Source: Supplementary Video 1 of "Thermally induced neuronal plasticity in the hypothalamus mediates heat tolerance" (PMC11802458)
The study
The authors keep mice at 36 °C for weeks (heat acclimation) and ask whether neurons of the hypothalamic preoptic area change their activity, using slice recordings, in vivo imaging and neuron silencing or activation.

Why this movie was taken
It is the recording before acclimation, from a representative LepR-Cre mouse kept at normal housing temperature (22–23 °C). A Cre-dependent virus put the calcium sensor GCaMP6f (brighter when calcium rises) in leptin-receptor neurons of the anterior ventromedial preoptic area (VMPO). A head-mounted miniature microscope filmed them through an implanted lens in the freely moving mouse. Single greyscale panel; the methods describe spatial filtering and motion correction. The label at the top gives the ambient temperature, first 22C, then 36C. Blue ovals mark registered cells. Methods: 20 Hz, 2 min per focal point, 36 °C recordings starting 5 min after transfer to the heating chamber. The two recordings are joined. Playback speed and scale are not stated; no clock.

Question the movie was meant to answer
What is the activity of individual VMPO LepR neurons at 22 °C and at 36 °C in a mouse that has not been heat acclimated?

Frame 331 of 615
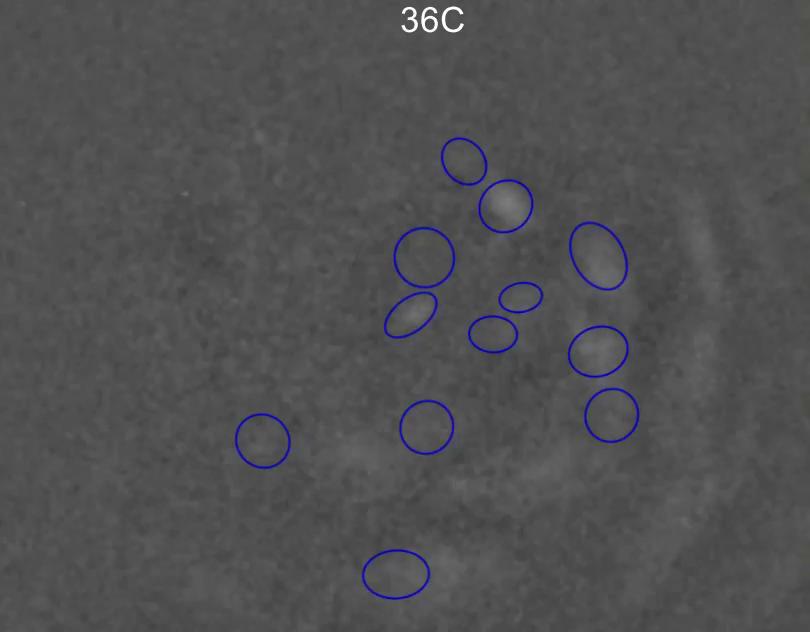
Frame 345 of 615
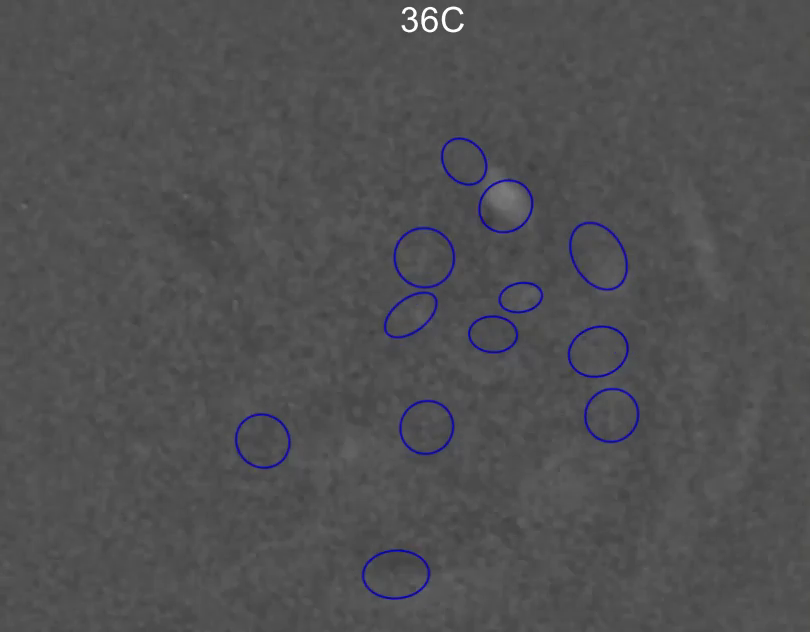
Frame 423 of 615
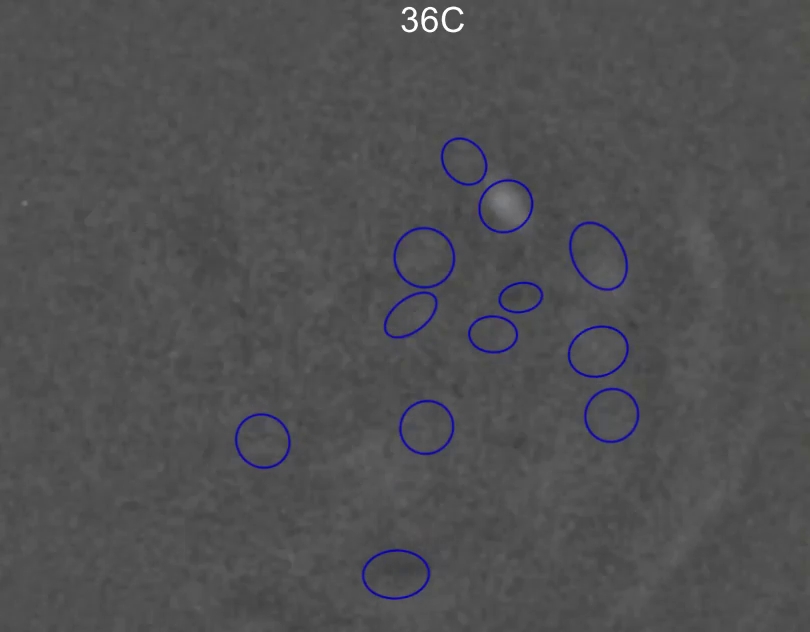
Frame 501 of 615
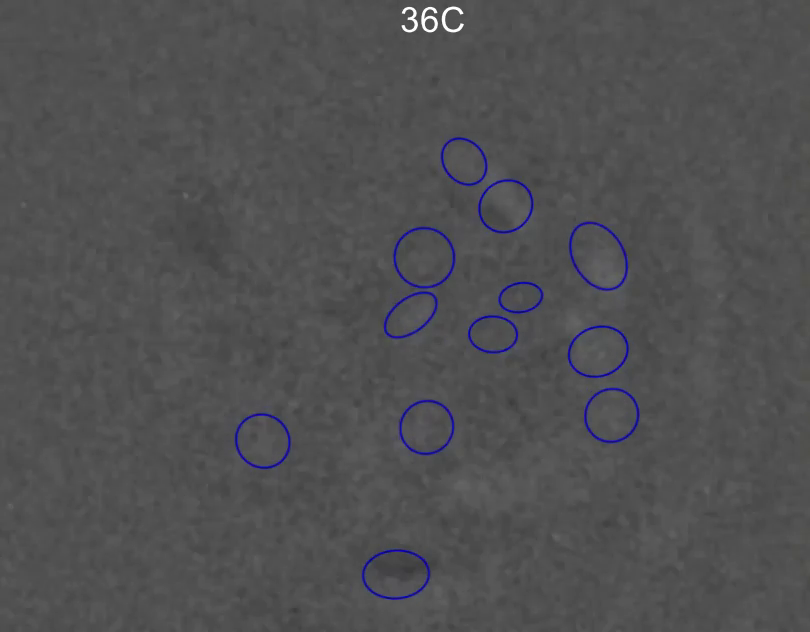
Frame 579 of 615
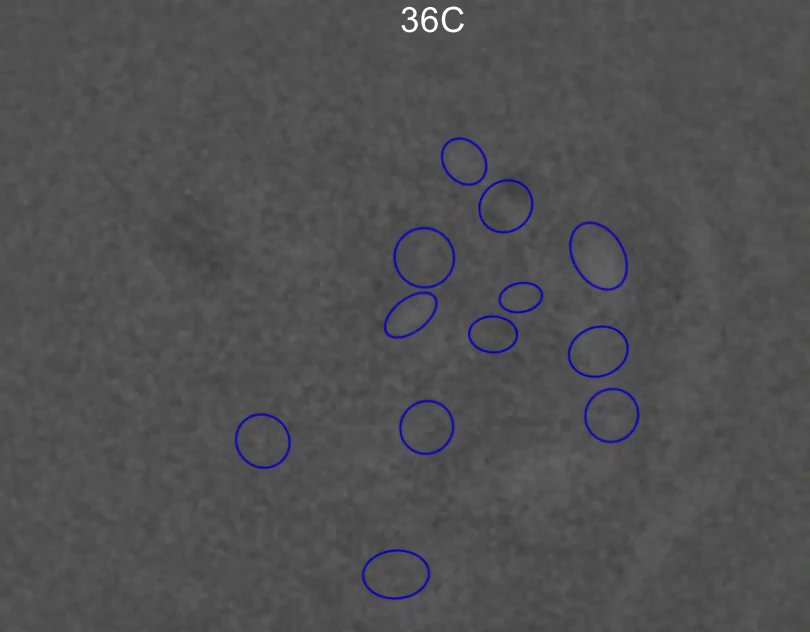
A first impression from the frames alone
Heat-period bursts seem to recruit neurons in a repeated order, and the early and late sets are interleaved in space. Seen: at 331-334 the tall oval, larger oval and elongated neurons are bright. By 345-351 they have mostly faded, while the second-from-top neuron and the upper small oval still glow. At 439 and 597 the second-from-top neuron is brightest, with the large round neuron lit and the early cells fading. At 579 the tall oval and elongated neurons are already light while the second-from-top neuron is not. The topmost and second-from-top neurons are neighbours but follow different schedules, whereas the elongated and tall oval neurons sit on opposite sides of the cluster and rise together. A tilt of the focal plane or local light scatter would group neighbours, so this layout favours physiology. Inference: VMPO LepR neurons may include a fast subset and a slower integrating subset, through different excitability, different inputs or local excitation. Caveat: in the first burst the second-from-top neuron starts with the others and is only late to peak.

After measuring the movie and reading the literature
One heat-responsive neuron, perhaps two, lags its neighbours
In one mouse exposed to heat, most of the marked brain neurons that responded brightened together in four shared bursts, while one of them, and less securely a second, built up and faded seconds later, for a reason that fluorescence alone cannot show.

What cannot be settled comes first: no spikes, no isolated-event decay times and no second mouse are available, so cause and generality are untested.

At 22 °C the marked leptin-receptor neurons show no shared bursts. At 36 °C they light up in four large bursts and a small one. Of nine cells scored, six, on both sides of the field, share zero lag and have no repeated half-rise order among themselves. The second-from-top cell and the upper small oval reach half-height later in four of four large bursts, by about 3-12 and 6-20 display frames (roughly 1-5 and 2-8 s). In the small burst neither responds above noise. The large round neuron is not reliably late. So the late group is two cells, not a set of three.

Is this recruitment in sequence? A simpler description fits the second-from-top cell. Passing the early cells' mean through one leaky filter of about 12 s, with no delay, gives r 0.91 (0.47 unfiltered; shift null at most 0.36) and predicts left-out time blocks with r 0.85-0.98. Burst onsets miss the model by up to 4 frames, and deconvolution leaves one or two samples of lag, so a small true delay remains possible. For the upper small oval the fit is weak and falls to r 0.40 once background is removed. Whether slow firing or slow calcium clearance is responsible is unknown.

In the second movie, same mouse after acclimation, both cells rise after three early cells (329 and 325 versus 315), and the second-from-top cell again fits a slow filter (r 0.91, about 8 s). This is one temperature step: the chance of both falling among the latest three of ten is about 0.07. The right-lower cell changed from early to latest, and the large round cell became first.

Optics remain a concern. Movement covaries with the bursts, one strong motion model weakened the lag correlation, and a glowing arc at the lens edge is slow too. Against this, the lag survives linear motion regression and brightest-pixel tracking, the slow fit survives removal of the arc, and only five of 247 patches are slow, two on this cell and three at the arc.

Extended Data Fig. 3c very likely plots this recording, and panel f shows mixed decay shapes, but nothing I read analyses order or decay. The paper's slow responders are slow over hours. The nearest other work, slow integrating cells in the ventromedial hypothalamus, makes this a small new case of a known kind. It supports differing time scales in one or two cells, not a recruitment order.

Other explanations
Estimates for the cause of the second-from-top lag; all inferred.
1. Slow calcium or indicator clearance in a strongly labelled cell. For: it has the largest amplitude of the marked cells before acclimation, one exponential suffices, and slowness persists in the same cell. Against: the dimmer upper small oval is also late. Isolated-event decays not measurable here. About 0.42.
2. Slow neuronal integration or lasting synaptic/persistent-current drive. For: known in other hypothalamic neurons. Against: no spike data and nothing that separates it from rival 1. About 0.28.
3. Serial recruitment or delayed input. For: burst 2's main rise is about 12 frames late; residual lag of 1-2 samples after deconvolution; burst 3 later than model. Against: a filter with no delay predicts most of the lag; burst 1 starts almost with the group. No paired recording or stimulation. About 0.15.
4. Movement, focus, out-of-focus light or neighbour spill-over. For: hot-pixel shifts explain 11-35% of variance; the edge arc follows the slow component before (r 0.71 at 12.5 s) and its lower part after acclimation (r 0.75 at 6 s, half-rise 327); the footprint is not uniform; a quadratic-plus-velocity motion regression reduced the r of the second-from-top lag to 0.29, its best lag moving to +26 frames. Against: linear motion-regressed centroid lags stay positive in 4/4 bursts for both late cells; brightest-pixel tracking gives r 0.92; the slow fit survives arc removal. About 0.15.
5. Noise: unlikely for second-from-top given shift null and bootstrap; possible in part for upper small oval.

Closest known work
Nearest opened: PMC11802458 (source): same cells and very likely the same recording plotted; slow responders defined over hours. Left as new: only the seconds-scale lag and slow decay of one cell (perhaps two) relative to six others.
PMC9990527 (opened, passages): miniscope imaging; about 20% of VMHvl Esr1 neurons contribute to a slow integrating dimension (time constant over 50-100 s), while MPOA Esr1 neurons in social behaviour have fast dynamics and no line attractor. Same: fast and slow cells in one hypothalamic population. Differs: nucleus, stimulus, tau about 10 s here.
PMC4912688 (opened, passages): AGRP, POMC and paraventricular neurons integrate inputs over extended times through Nav1.7; electrophysiology, other nuclei, no heat.
PMC11729562 (opened, passages): preoptic TRPV1 calcium signal after heat acclimation, in 10-min bins; no single-cell order.
PMC12393463 (opened by keyword): POA LepR neurons and warmth; hits show only a reporter line.
PMC11499281, PMC11499253, PMC13711095 (search openings only): hypothalamic line attractors; fast and slow calcium events in kisspeptin neurons.

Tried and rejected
Fixed order among all cells: the six early cells show no repeatable half-rise order. Large round neuron as late: rejected. Stable early identity: rejected for right-lower, which becomes latest. Month-later repeat as strong proof: withdrawn, chance about 0.07 and one step only. Upper small oval as a firm slow filter: withdrawn, r 0.40 after background removal. Pure motion: linear hot-pixel regression does not remove the lag; a quadratic-plus-velocity version cut r to 0.29 with best lag +26 and is reported as unfavourable. Saturation: maximum grey 146, none. Repeated frames: none. Failed scripts: checks, redone as 21 and 40. Post-acclimation detrended cross-correlations were low or at large lags for several cells, so the step rise was used.

